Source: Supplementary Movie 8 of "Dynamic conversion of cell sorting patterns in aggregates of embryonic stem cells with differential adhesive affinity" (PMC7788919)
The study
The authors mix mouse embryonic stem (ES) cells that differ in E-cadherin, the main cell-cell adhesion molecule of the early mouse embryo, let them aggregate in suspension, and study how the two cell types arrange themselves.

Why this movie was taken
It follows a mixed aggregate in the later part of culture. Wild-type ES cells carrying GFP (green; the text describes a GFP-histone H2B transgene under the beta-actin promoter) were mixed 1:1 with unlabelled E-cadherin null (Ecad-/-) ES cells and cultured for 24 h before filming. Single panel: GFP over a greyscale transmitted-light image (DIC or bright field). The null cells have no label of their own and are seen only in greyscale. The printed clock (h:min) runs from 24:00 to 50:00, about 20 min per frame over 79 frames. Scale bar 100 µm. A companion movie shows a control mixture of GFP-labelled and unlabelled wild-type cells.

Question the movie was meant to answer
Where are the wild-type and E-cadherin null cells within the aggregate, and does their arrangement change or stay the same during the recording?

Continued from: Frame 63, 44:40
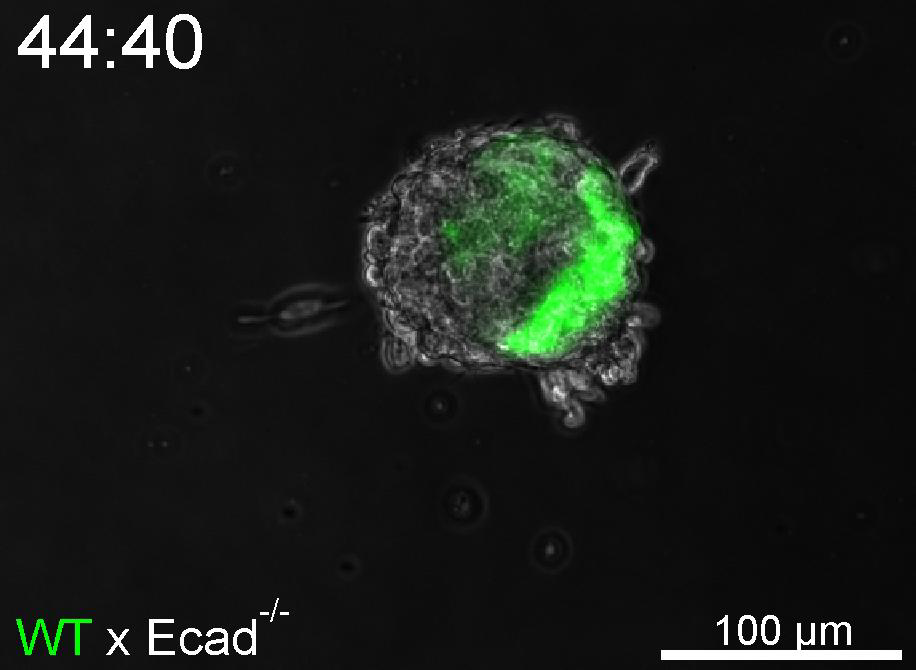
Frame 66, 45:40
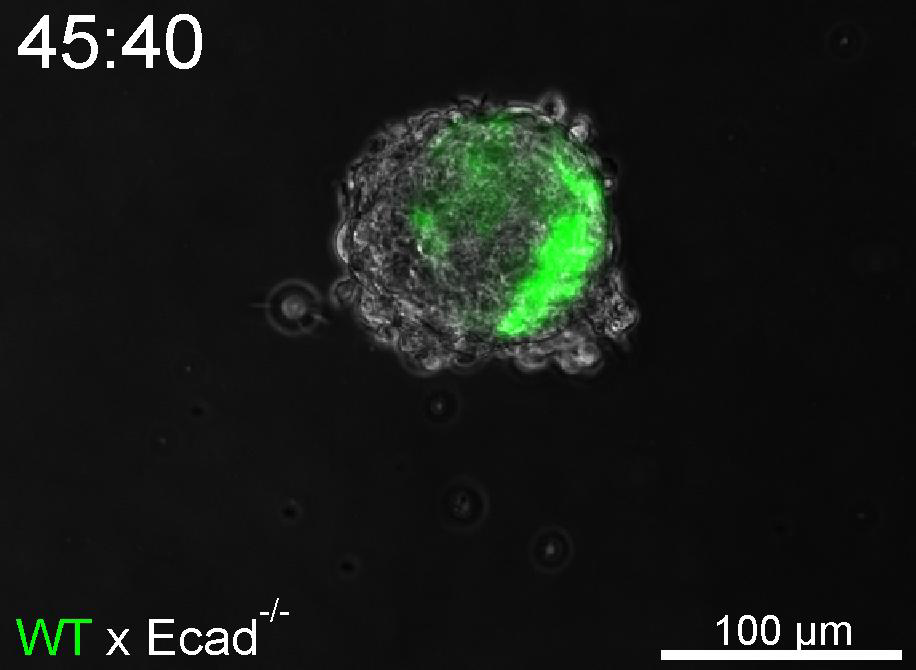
The wild-type cells keep one cohesive, off-centre domain while the aggregate turns only slightly. The GFP crescent narrows at one end by 45:20, leaving a thick mass with a thinner arc along the edge. The dim GFP patches keep their places, so a slight tilt or local rearrangement fits better than dispersal.

The unlabelled cell outside the aggregate rounds up over the hour. Its spindle shortens by 45:00, the body swells by 45:20, and at 45:40 it is a sphere trailing thin processes that resemble retraction fibres. It hardly moves as the aggregate drifts, supporting anchorage to the dish. It may be rounding for mitosis, but loss of spreading or early death would look similar, and no division is visible.

Rim cells, presumably mostly null, keep exchanging contacts. The flank knob resolves into two round cells that then sit closer to the body, while the hanging clump gathers into low mounds rather than shedding.

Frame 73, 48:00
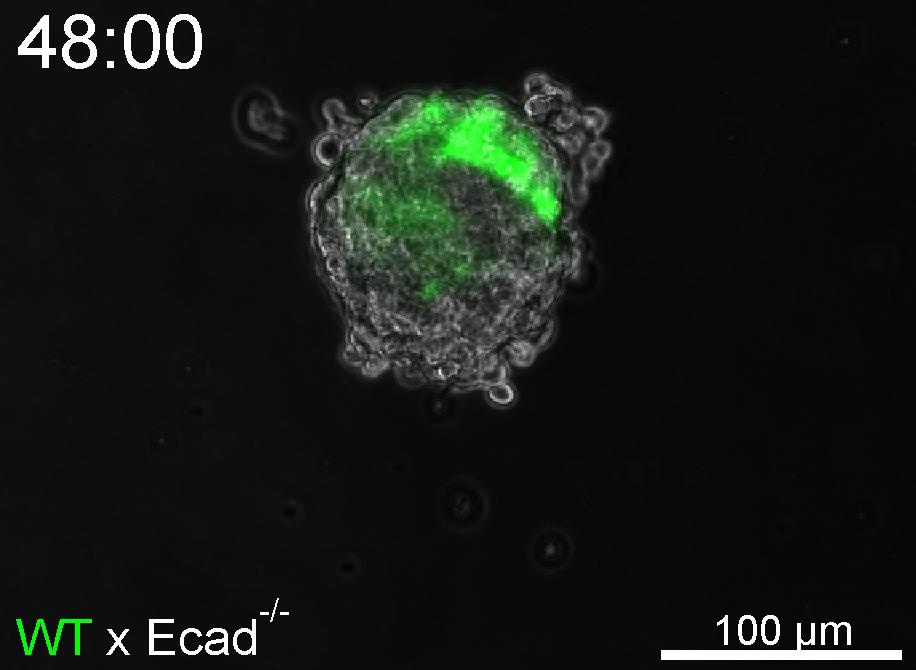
The wild-type cells keep one cohesive, lopsided domain through another rigid turn. The GFP crescent changes only modestly until 47:40, then swings by roughly 60° within 20 min together with the dim GFP region and loose neighbouring clump. Because their order is preserved, migration need not explain the new position. A GFP-poor zone persists between crescent and dim region, while textured, unlabelled cells cap the opposite side. The dim GFP probably marks deeper or weakly expressing wild-type cells, so their compartment may be bulkier than the crescent suggests.

The aggregate drifts against the outside cell at 46:00 and is clear of it again by 46:20. A second round cell, at the rim at 46:40, lies free by 47:00; it was probably shed or brushed off the surface, since it first shows well away from the other, though its origin is not seen. The first cell keeps its place until about 47:00, nearly 3 h in all, then shifts, so it was anchored only for a time, if at all.

At 48:00 the rim clump is an open chain of rounded cells, presumably mostly null, still held by weak contacts.

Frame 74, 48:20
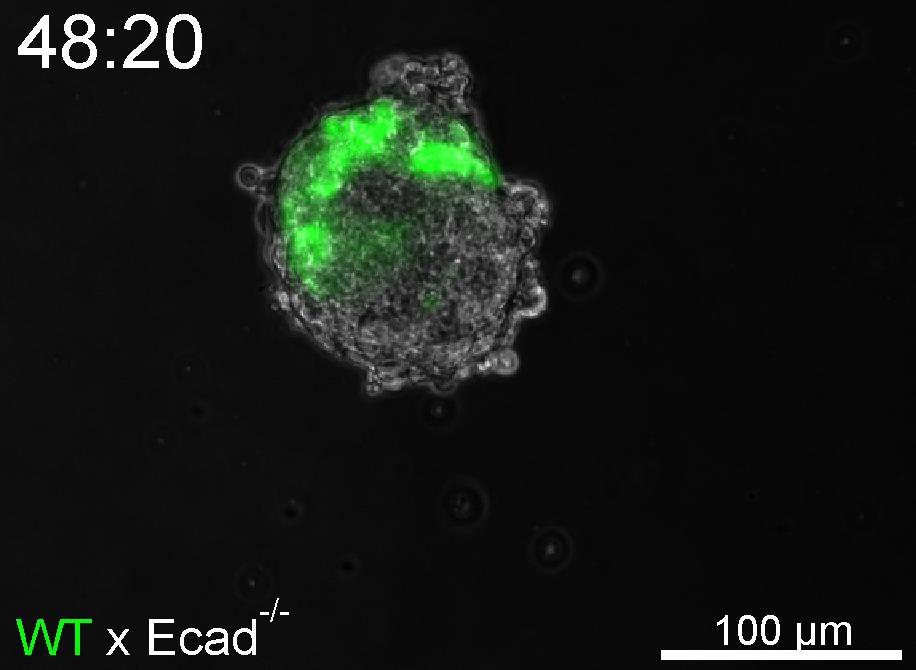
The wild-type cells still occupy one side of the aggregate, but a fast roll now shows their domain as a long, patchy arc hugging much of the edge. The loose clump at the rim swings by very roughly 40°, so the body clearly turned. In-plane rotation alone cannot make one compact crescent into two bright GFP segments plus a peripheral patch, so a tilt or focus change probably contributes. Cells are unlikely to have spread this far in 20 min.

The newly bright flank, where GFP had been mostly dim, supports depth more than weak expression as the cause of that dimness. The wild-type compartment may be a curved cap partly wrapping a GFP-poor interior, whose cells could be null or GFP-dim. It remains lopsided and close to the surface, with only a small GFP spot deep in the unlabelled side.

The open chain of rim cells, presumably mostly null, gathers into a compact knob. The free cell seen at 48:00 is gone from its former place. One round cell projects from the rim, but a similar cell was already attached there at 48:00 and the turn would carry it round to this position, so it need not be the free one rejoining.

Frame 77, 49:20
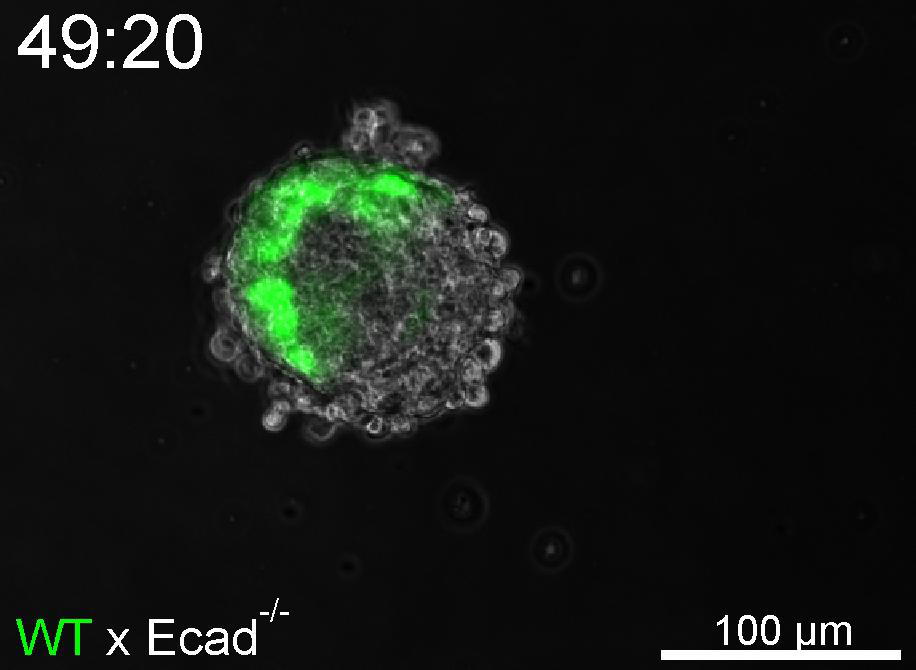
The wild-type cells keep their curved, lopsided domain for the hour, so the long arc was not a one-frame artefact of the last roll. Its two ends and the small GFP spot in the unlabelled territory shift in the same sense, consistent with a modest turn of about 25°, perhaps with some tilt. The bright segments lengthen and partly merge, and by 49:20 the segment nearest the clump has become thinner and patchier; changing focus or cells overlapping in depth could explain this as well as local cell movement. The dim GFP region and GFP-poor interior persist inside the arc, supporting a cap that partly wraps other cells. In the study's confocal stack of a separate 48-h mixed aggregate, GFP cells form a shell over a core packed with unlabelled nuclei, so null cells are a likely content here too, though not shown in this aggregate.

The rim cells, presumably mostly null, loosen again. Bulky knobs on the unlabelled side give way to many separate round cells by 49:00–49:20, over a smoother contour. The clump beside the wild-type arc turns less than the body and sits on a narrower contact, so its weak junctions probably slide or re-form, yet still hold it.

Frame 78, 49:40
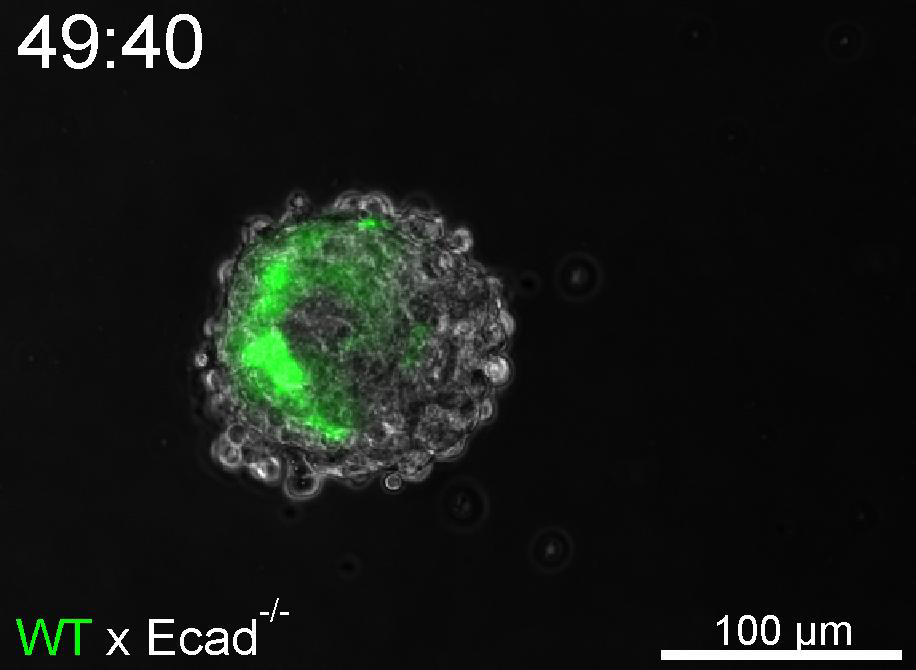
The wild-type cells keep their curved, lopsided domain while the aggregate drifts and turns slightly. The lower end of the GFP arc and the small GFP spot in the unlabelled territory shift in the same sense, but turning alone does not explain why the far arm fades to a small peripheral streak as the middle patch stays intense. A tilt or focus change within 20 min is likelier than wild-type cells leaving. Dim GFP now borders more of the GFP-poor interior, strengthening the case for a cap around it, though that interior's genotype remains unknown.

The clump that stood off on a narrow contact no longer projects; low, rounded cells occupy roughly that stretch of rim. It may have settled back through weak contacts, or rolled above or below the body; shedding is not seen. Rounded, presumably mostly null, cells now fringe nearly the whole surface, and the unlabelled layer beside the arc's lower end looks thicker. With the view changed, this does not establish progressive enclosure.

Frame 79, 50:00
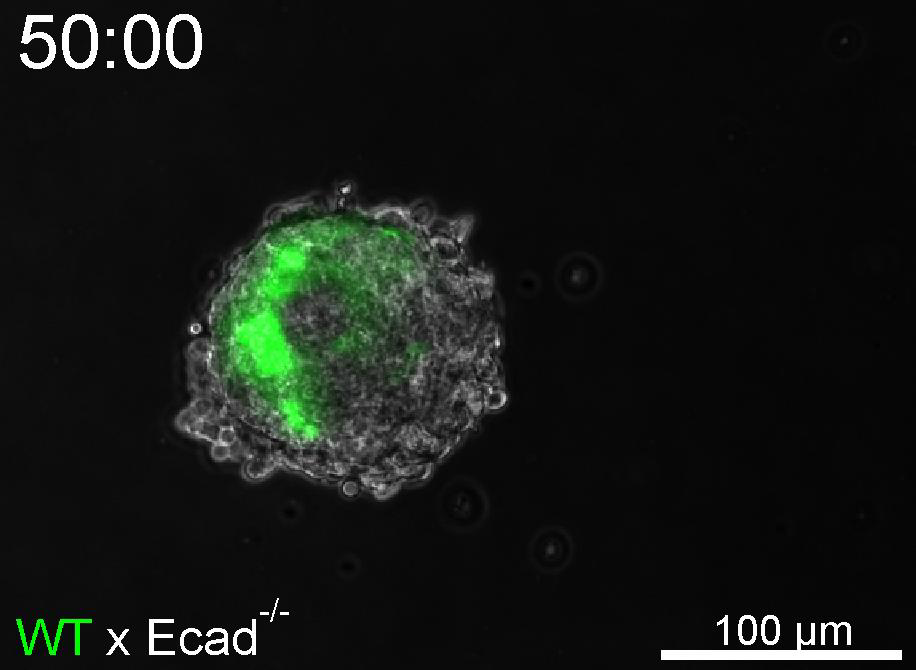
The wild-type cells end the recording in one cohesive domain on one side of the aggregate, but no longer as the compact mass of 24:00. The GFP arc, its fading peripheral streak, the small deep GFP spot and several rim cells all swing back in the same sense by roughly 15°, so a modest rigid turn explains most of this step. The GFP-poor interior now looks rounder and nearly ringed by dim GFP, which fits a partly wrapping cap. It could hold null cells or GFP-dim cells; a cavity is possible too.

Individual rim cells, presumably mostly null, ride round with the body, so weak contacts still hold them. A lobed clump gathers beside the wild-type domain while the unlabelled side flattens, so the even fringe at 49:40 was transient, though focus may contribute.

Across 26 h, this aggregate shows persistent, lopsided segregation with a labile surface: no general remixing, and no progressive enclosure of the wild-type cells by null cells. If anything the trend runs the other way. GFP covers about 28% of the projected body at first and about 36% at the end, while GFP in the central third falls to about a third of its starting level as the bright signal moves to the edge. Rolls cause part of this change of view, but growth and spreading of the wild-type cells along the surface could contribute. E-cadherin differences probably maintain the segregation, although the null cells' identity remains inferred.

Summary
Wild-type ES cells can bind one another through E-cadherin linked to cortical actin, which favours broad, durable contacts. Null cells lack these bonds and probably rely on weaker adhesion; in other work they carried extra N-cadherin yet aggregated slowest (PMC3925315). By 24:00 this difference had probably already sorted the aggregate: GFP-labelled wild-type cells formed one compact, off-centre domain, with unlabelled, presumably mostly null, cells around it and filling the opposite side. The domain stayed coherent to 50:00 but was seen successively as a band (32:20), a broad mass (41:00), a crescent (48:00) and a curved arc near the surface (50:00). Many of these changes came with rapid turns or tilts of the whole aggregate (27:20–28:00, 30:20–31:00, 43:20–43:40, 47:40–48:20), so migration need not explain them. Over 26 h the aggregate roughly doubled in projected area, GFP came to cover about 36% of it instead of 28%, and the bright GFP left the middle for the edge. The unlabelled rim was much more labile, as rounded cells clumped, flattened and loosened within tens of minutes while mostly staying attached outside a smooth inner contour around both populations.

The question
The movie answers this partly. Wild-type cells occupy one coherent, lopsided domain under a thin unlabelled covering; unlabelled cells form most of the opposite side and the loose outer rim (24:00, 32:20, 41:00, 48:00, 50:00). This segregation persists: I saw neither general remixing nor progressive enclosure of the wild-type cells, although small GFP patches in unlabelled territory (41:00, 50:00) suggest incomplete sorting. The arrangement does not stay identical, because by the end the domain looks like a cap partly wrapping a GFP-poor interior. How much of that is real spreading and how much a changed view is unresolved, since the aggregate rolls, the null cells carry no label and dim wild-type cells could be mistaken for them.

The companion recordings set limits on cause. In another mixed aggregate, filmed from the start, GFP cells gathered from a mixed cluster into one ball, with unlabelled cells loosely outside, by about 6 h. In the wild-type control the GFP cells also begin as one coherent, off-centre patch at 24 h under an unlabelled margin, so a GFP cluster seen from one angle does not prove sorting. By 48–50 h, however, the control's GFP is broken into patches across much of a smoother, rounder body with few loose cells, and its 48-h confocal stack is intermixed. The sharp, lasting boundary and the loose rim therefore fit the E-cadherin difference, but this movie alone does not prove it.

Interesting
First, the wild-type cells do not end as an enclosed core. Earlier work found wild-type cells at the core with null cells around them after two days (PMC3925315), as differential adhesion predicts. Here they end as a peripheral cap (48:20–50:00), and the confocal stack of a separate 48-h mixed aggregate shows a GFP shell over a core packed with unlabelled nuclei. Wild-type cells may spread over the null mass, perhaps because surface polarity or differentiation outweighs adhesion. I am fairly sure of the peripheral position and unsure of the cause. Two-colour light-sheet imaging of single aggregates, with polarity and primitive endoderm markers, would test it.

Second, the smooth contour encloses GFP and unlabelled regions alike (41:00, 48:00, 50:00). Null cells may compact through another cadherin, such as N-cadherin, or GFP-dim wild-type cells may contribute. I am fairly sure of the contour but unsure of its cause. A null-cell label, N- and P-cadherin staining and cadherin blocking would test this.

Third, the main body widens from roughly 92 to 128 µm, so there is net growth, while a few unlabelled cells lie free near the rim (44:20–48:00). Null cells may be lost preferentially, changing the 1:1 ratio. Growth is secure despite rolling; preferential loss is a guess, and the rising GFP share does not show it, because the GFP share also rises in the wild-type control. Counting both genotypes over time, with division and death markers and the shed cells included, would test it.

